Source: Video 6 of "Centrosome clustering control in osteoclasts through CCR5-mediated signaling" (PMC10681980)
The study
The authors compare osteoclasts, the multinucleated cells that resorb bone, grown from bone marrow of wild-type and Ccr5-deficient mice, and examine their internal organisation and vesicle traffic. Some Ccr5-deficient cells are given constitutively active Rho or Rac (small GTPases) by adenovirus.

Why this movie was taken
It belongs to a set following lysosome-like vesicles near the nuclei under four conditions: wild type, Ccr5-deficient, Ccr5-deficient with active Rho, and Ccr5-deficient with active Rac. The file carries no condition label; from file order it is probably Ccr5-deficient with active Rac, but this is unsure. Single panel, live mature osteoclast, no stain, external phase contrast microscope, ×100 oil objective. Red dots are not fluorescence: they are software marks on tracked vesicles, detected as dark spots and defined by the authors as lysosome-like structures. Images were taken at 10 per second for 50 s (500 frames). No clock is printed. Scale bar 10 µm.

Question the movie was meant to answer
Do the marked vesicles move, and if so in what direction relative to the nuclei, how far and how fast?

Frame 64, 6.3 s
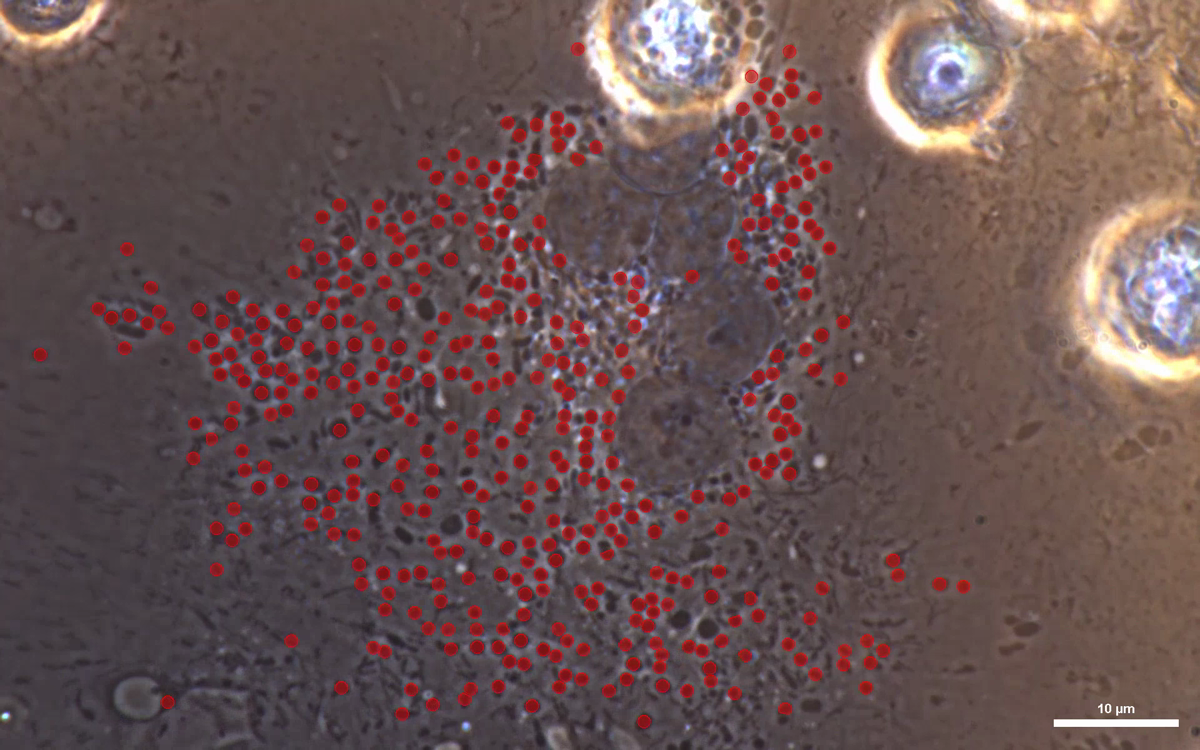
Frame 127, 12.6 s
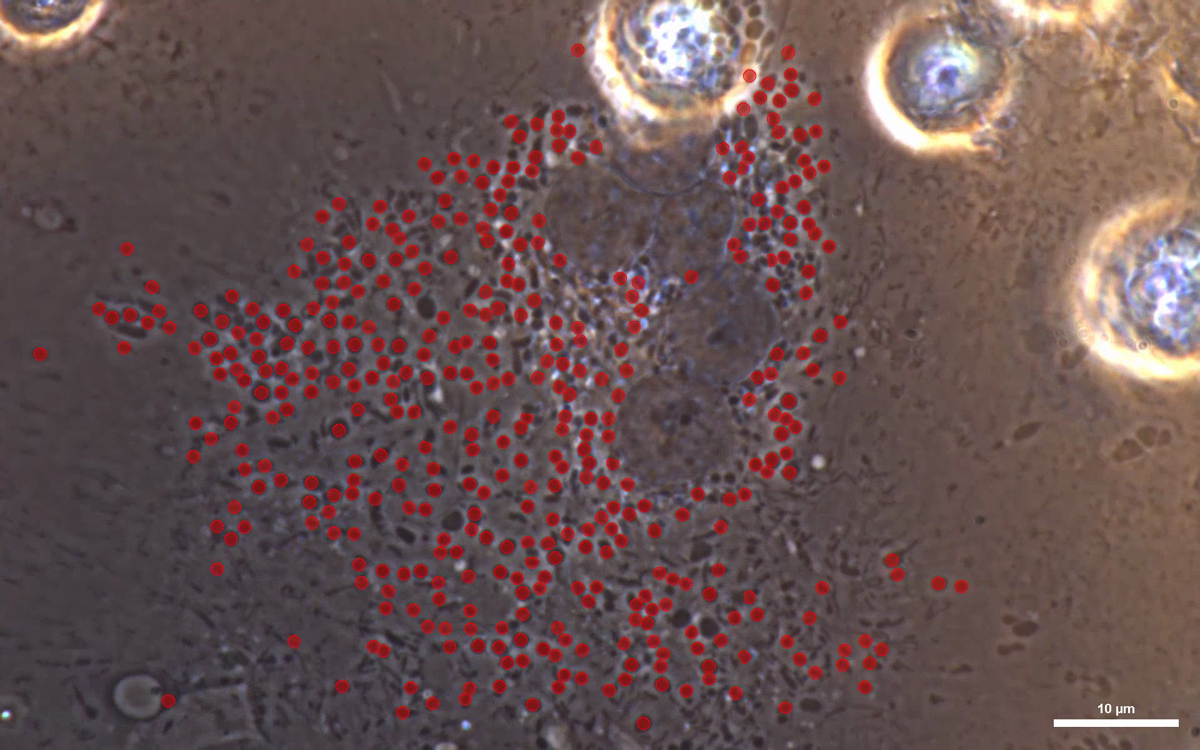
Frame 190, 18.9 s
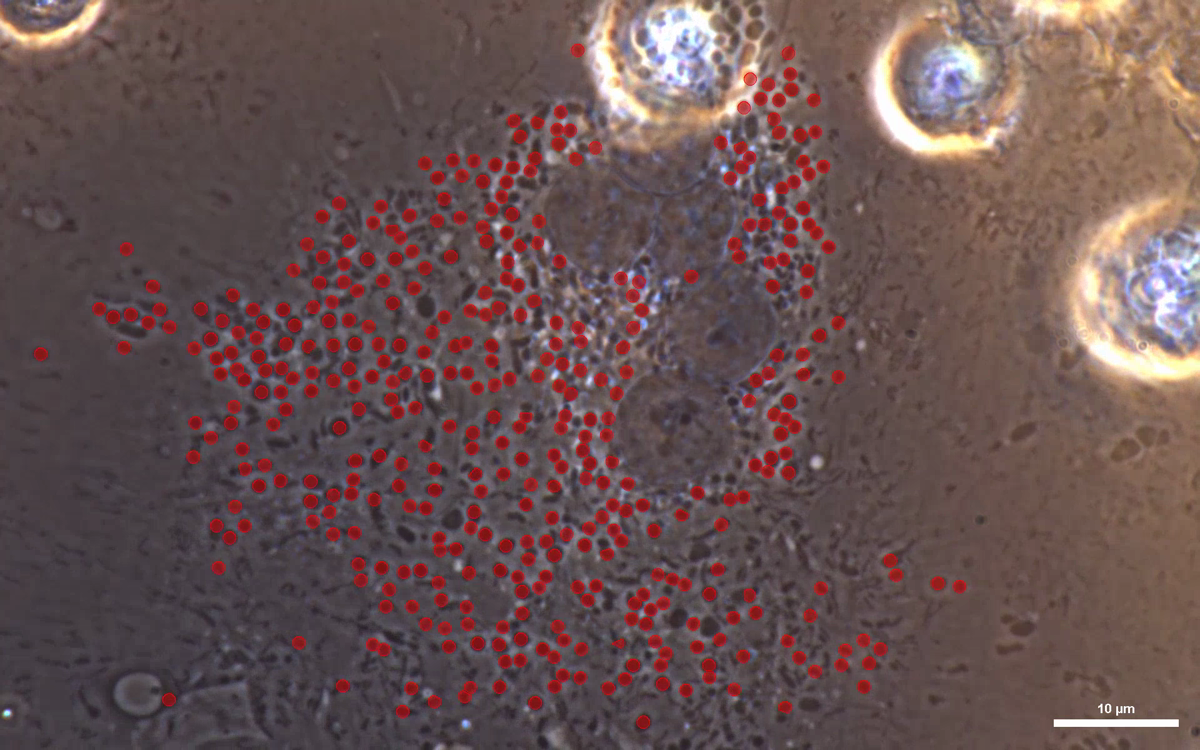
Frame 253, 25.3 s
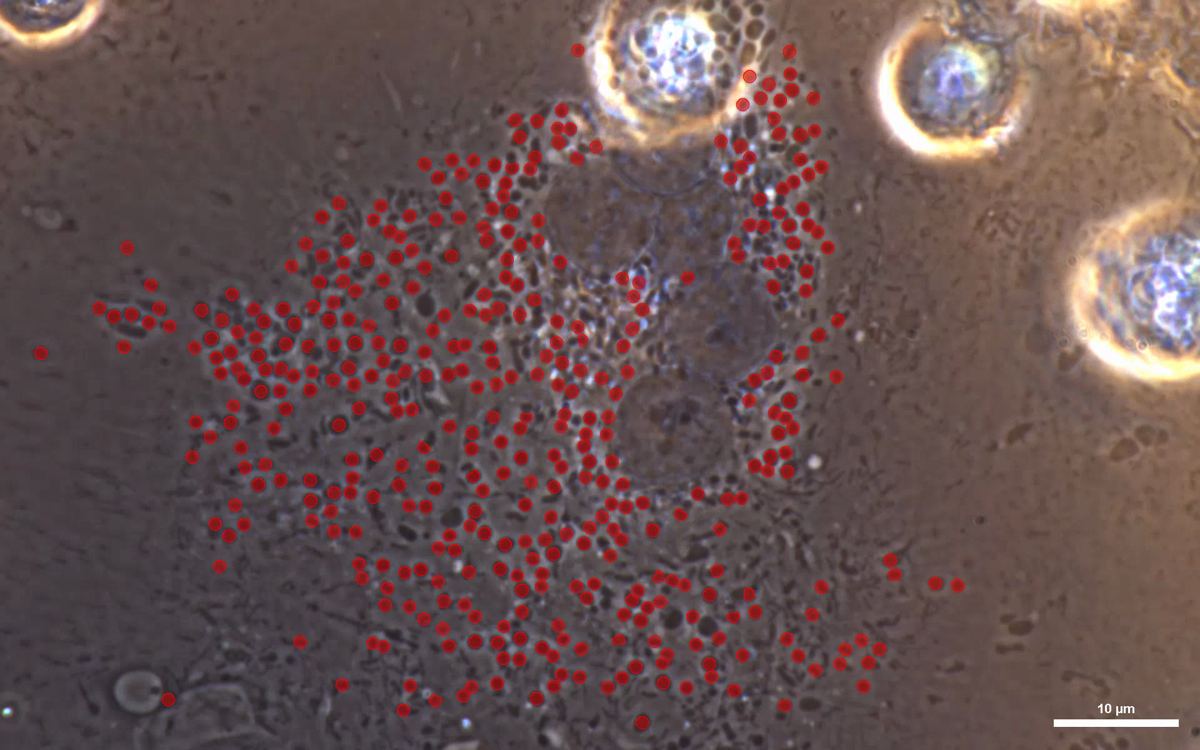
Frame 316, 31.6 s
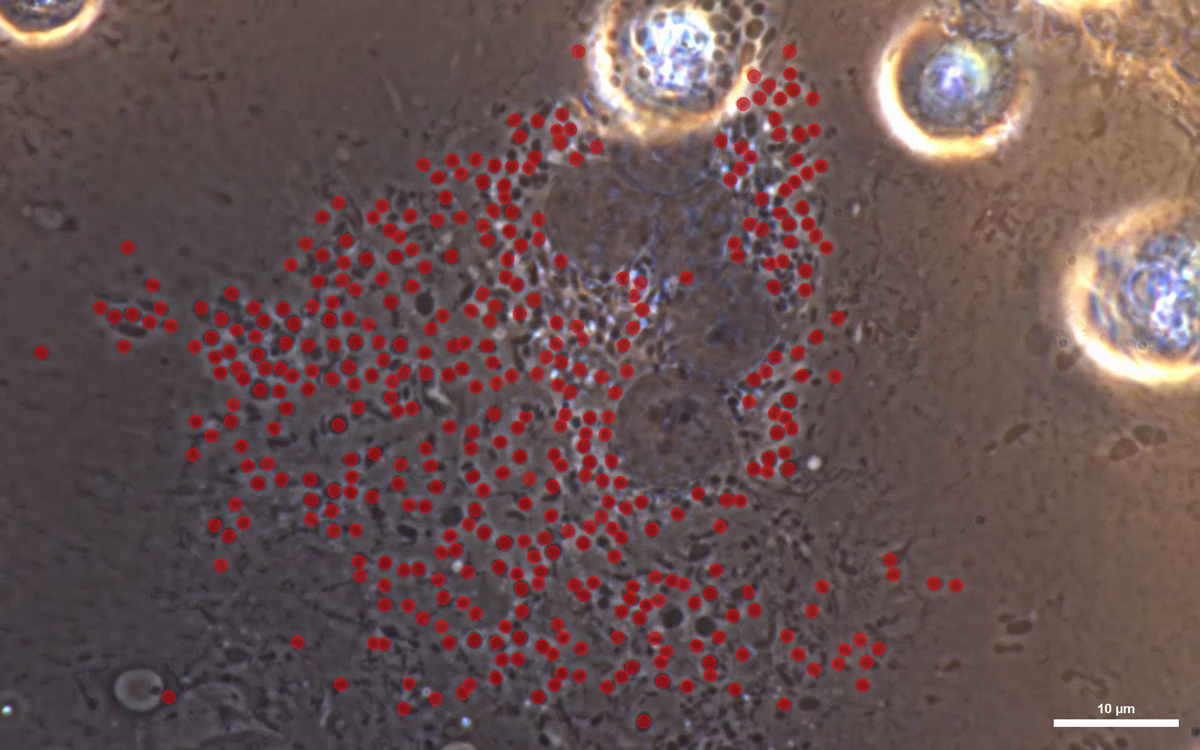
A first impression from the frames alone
One vesicle among about 400 makes a 5 µm inward run past stationary neighbours. Seen and measured in the notes: one marked vesicle moves about 5 µm toward the end nucleus between about 2 and 35 s at 0.1-0.3 µm/s. It pauses and restarts, while half of the 405 marked vesicles move less than 0.5 µm in 50 s. Known from other cells: motor-driven lysosomes often move at 0.5-1 µm/s, so this run is slow. Inference: tracks exist here but nearly all cargo is restrained, and this vesicle was selectively released or differs in its motor, probably dynein. The companion movies reached only 1.3-1.7 µm, though two of them are shorter.

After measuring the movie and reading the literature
One vesicle's slow inward run in an osteoclast
In one osteoclast that the paper's figure identifies as wild type, one of about 400 marked dark vesicles moves slowly about 5 µm toward a nucleus while most others barely move, a known kind of stop-and-go transport seen once and not tied to any mutation.

What cannot be tested comes first: these recordings have no microtubule, motor or lysosome label, so the cause of the movement and the vesicle's identity are untested.

What is seen is solid. In this 50 s label-free movie one of 385 fully tracked marks starts 13.5 µm from the end-nucleus centre, moves inward in two phases with a pause at about 18-22 s, passes between two large dark vesicles and stops about 9 µm from the centre. Net travel is 5.06 µm, or 4.71 µm drift-corrected, at no more than about 0.32 µm/s. The mark never jumps: its largest step is 0.14 µm, its nearest neighbour stays 0.8 µm away, no dark spot stays at the start, and none waits at the end.

It is an outlier among marks: 71% move under 0.5 µm and only one other exceeds 2 µm. In equal 30 s windows the three companion movies reach 0.9-1.3 µm, against 4.4 µm here. That is one cell per condition, so no genotype effect follows.

Several measurements cut against the first reading. Four of 15 neighbours moved more than 1 µm, and a small group beside the path crept together. Unmarked granules also run about 2 µm in this cell, with one such track in the Rho-CA cell. Slowness is not peculiar to this vesicle: no tracked dark spot exceeded 0.5 µm/s in any of four movies, with a tracker that recovered 14 of 30 synthetic fast spots. And the condition was misassigned: Fig. 5E shows this field as wild type. Selective release by active Rac in a mutant cell falls away.

The simplest explanation is intermittent motor transport, slowed by crowding. This is inference; dynein is plausible but untested, and local flow remains a weaker rival.

The paper says wild-type vesicles move predominantly toward the nucleus. In this cell the mean inward shift toward the end nucleus is only 0.06-0.15 µm. The paper does not describe the run, and its scatter shows no such point. Its summed-path measure hides it, since 56 marks have longer paths.

The biology is familiar. PMC8938454 states that lysosomes form a relatively immobile pool with a minority making long runs; PMC3908945 measures stop-and-go runs. What is left is a single additional example. The useful by-products are the corrected condition label and the missing longest mover in the published scatter.

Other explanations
1. Local cytoplasmic flow or contraction carrying it (about 15%). For: five vesicles beside the path creep about 1.5 µm. Against: they go up-left, gradually; the runner goes upward with pauses, and other neighbours stay put.
2. Actin/myosin or kinesin on mixed-polarity microtubules (about 8%): fits the slow speed; not testable without labels.
3. Mark swap or tracking jump (about 2%): largest step 0.14 µm, neighbour never nearer than 0.8 µm, no dark spot left at the start or waiting at the end.
4. Stage drift (<1%): median drift about 0.4 µm over 50 s.
Squeezing between the two large dark vesicles could not be tested: opaque marks hide their edges and the measured gap is unreliable.

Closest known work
Nearest: PMC8938454 (opened): lysosomes are mainly a relatively immobile pool and a minor population undergoes long-range microtubule transport. Same behaviour; differs in HeLa cells and fluorescent label.
PMC3908945 (opened): runs alternate with diffusion, median retrograde 0.56 ± 0.53 µm/s; same pattern, faster, BS-C-1 cells.
PMC2943471 (opened): NK lytic granules, 31% immobile and 42% directed in cytosol; differs, directed movement is common.
PMC9945426 (opened): secretory lysosomes in live osteoclasts are a dynamic tubular network that collapses with nocodazole; same cell type, no run statistics in the passages read.
PMC3207863 (opened): LIS1/dynein/Plekhm1 in osteoclasts; no live lysosome tracking in the passages read.
PMC12914761 (title and abstract only): external apodized phase contrast.
Left as new: only that one such run occurs in one label-free wild-type osteoclast recording.

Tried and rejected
Mark swap at the path kink: rejected. Stage drift: too small. Unequal recording length: does not explain it. Independent dark-spot tracker including unmarked spots: recovers the runner in fragments (2.8 and 2.3 µm). Straight unmarked tracks over 1.5 µm in 30 s: 2 in this movie, 0 in KO, 1 in Rho-CA, 0 in Rac-CA; so one unmarked run also occurs outside wild type. Fast tracks (>0.5 µm/s over 2 s): 0 in all 4 movies; positive control 14 of 30 injected. Two of four top unmarked hits in a check were changes at floating cells, so raw counts there are not used. Gap between the two large vesicles: unreliable.

